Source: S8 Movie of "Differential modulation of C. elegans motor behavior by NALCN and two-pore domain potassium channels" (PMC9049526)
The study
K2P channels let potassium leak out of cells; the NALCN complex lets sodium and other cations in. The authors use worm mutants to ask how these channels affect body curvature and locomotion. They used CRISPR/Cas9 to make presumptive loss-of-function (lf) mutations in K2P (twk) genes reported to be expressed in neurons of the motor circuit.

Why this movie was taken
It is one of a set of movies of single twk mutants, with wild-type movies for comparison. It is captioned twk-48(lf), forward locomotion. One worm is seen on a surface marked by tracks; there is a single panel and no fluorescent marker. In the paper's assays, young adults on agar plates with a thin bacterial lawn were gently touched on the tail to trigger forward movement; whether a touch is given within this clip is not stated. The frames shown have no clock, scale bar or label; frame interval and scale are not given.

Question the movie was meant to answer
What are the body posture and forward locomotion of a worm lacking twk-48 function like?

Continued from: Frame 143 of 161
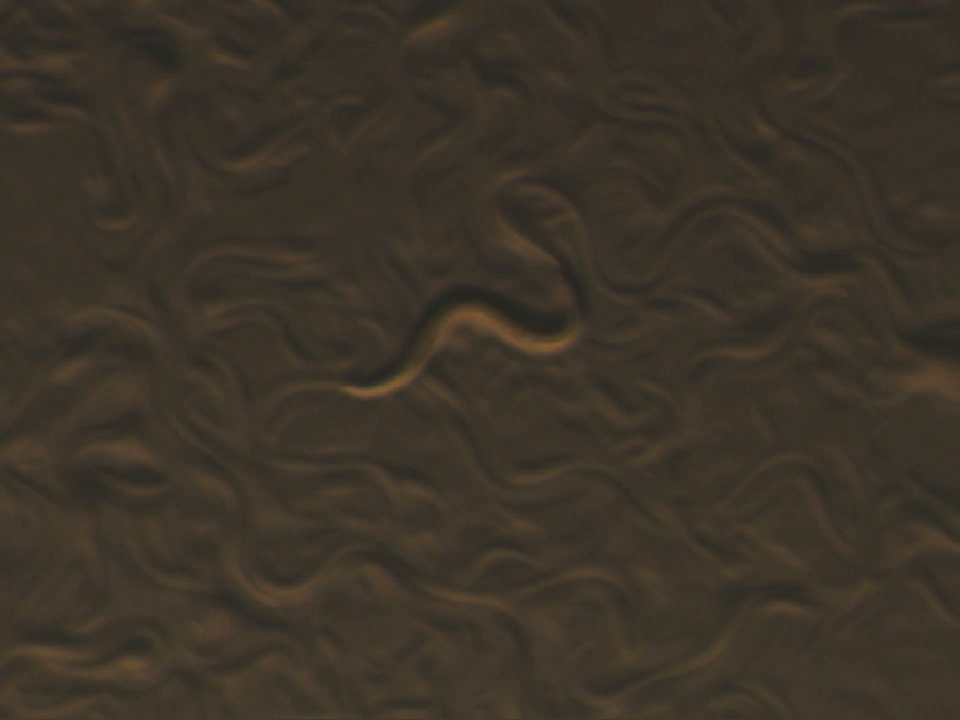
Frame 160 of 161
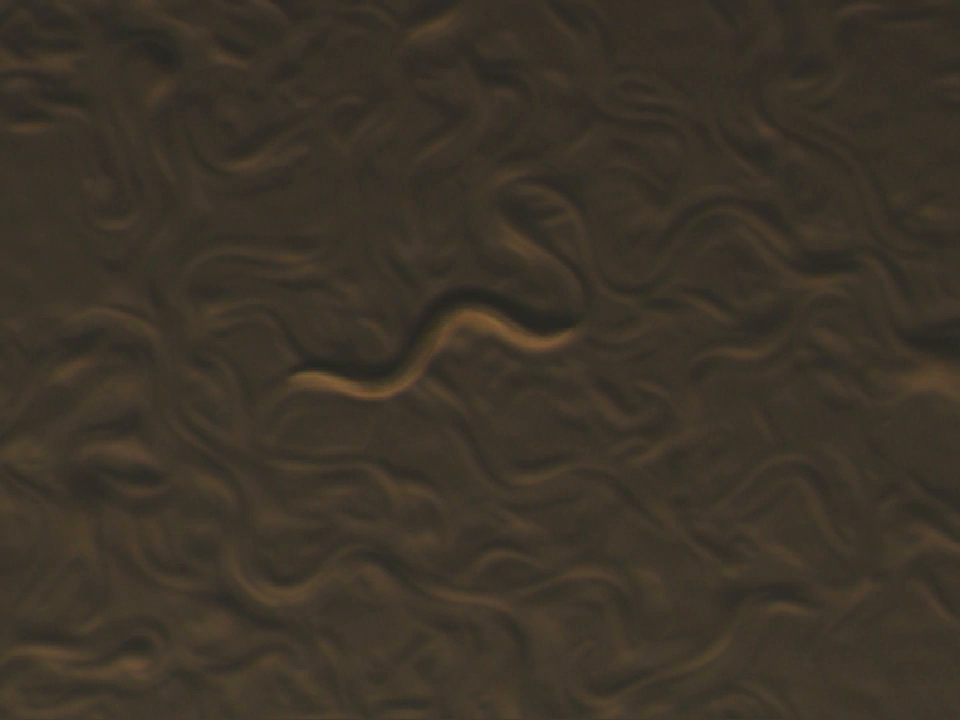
The mutant now crawls with a shallow, fairly regular wave, because its last deep bend is leaving at the tail. The head muscles first hold the opposite contraction, lifting the nose obliquely, then the nose levels and tips slightly back, so another switch is probably starting. This head bend stayed shallow and eased within about 10 frames. The head also left the old groove, so my suggestion that the groove guided its curve is weakened.

The tail slides down the steep limb and around the deep bend, emptying it, while the anterior bends stay fixed on the agar. The body advances about a seventh of its length and more of that slide is now along the line of travel. The pace is close to the earlier one, because the final few frames repeat a single image and do not show a pause.

Without TWK-48, this worm therefore sustains forward wave relay without visible reversal, and its bend depth varies widely between cycles, from about 70 to about 270 degrees of turn. Near-loops are not obligatory, so head drive probably fluctuates, through steering or excitability. Whether its bends are deeper or its speed altered still needs many wild-type animals filmed the same way.

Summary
Forward crawling in *C. elegans* depends on a head that alternates between dorsal and ventral muscle contraction, and on motor neurons that relay each bend tailward. Agar grooves resist sideways slip and turn the wave into thrust. This *twk-48* mutant does both throughout, with no visible reversal. Over frames 1–31 it starts and switches deep head bends while the body slides through bends fixed on the agar. The head swing that begins at frame 15 is prolonged: the nose bends back briefly at about 33–37, then the original side resumes and nearly closes a loop by frame 68. The nose switches at frame 69, and a deep bend on the other side makes a compact S by frames 94–107. Later swings are shallower (107–160), and the worm ends in an open, fairly regular wave. It slides about 2.1 body lengths along its path, at a fairly even pace, but its head moves only about one length in net terms. Loss of this potassium leak probably makes some neurons more excitable, but the movie does not show neuronal activity.

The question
The movie answers this partly. Without TWK-48, this worm crawls forward with alternating bends that travel head to tail, so loss of the channel does not abolish the rhythm, its coordination or its thrust. Posture is variable: single bends turn the body through about 130–270 degrees at frames 22–107 but only about 70–90 degrees in the later swings. Deep bending is therefore neither constant nor confined to one side, and it costs net progress. In the study's wild-type forward movie (one worm), sampled bends stay at or below about 125 degrees, the body spans roughly 80–85% of its length end to end (25–87% here), and more of the slide becomes net progress (about three quarters, against half here). Slide per frame is similar in both, if they play at the same rate. The deepest mutant bends thus exceed that one wild-type worm, but one animal each, with no time or length scale, cannot assign the difference to the mutation. Foraging worms also make spontaneous deep turns (PMC5030097), which could explain the near-loop.

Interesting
1. Head swings vary more than twofold in duration: about 54 frames for the near-loop, then about 33 and 23, against about 18–23 in the wild-type clip. The brief nose counter-bend at 33–37, 18–22 frames into the long swing, may be a switch that started near the usual time but was not sustained. The variation is clear; the cause is not. Compare swing durations and failed switches in many mutants, rescued worms and wild type, then image calcium in SMD and RMD.

2. Bend depth seems to be set at the head. Both deep and shallow bends keep their form as the body passes through them. Posterior neurons may copy head amplitude, or the groove may impose it. Moderately sure of the pattern. Test with curvature kymographs in swimming worms, and with TWK-48 restored only in head or only in body motor neurons.

3. Brief nose movements ride on slower swings (around 33–37, and around 127–143), suggesting partly separate control of the nose. Fairly sure they occur, unsure of the cause. Track nose and neck separately at higher magnification while silencing RMD.

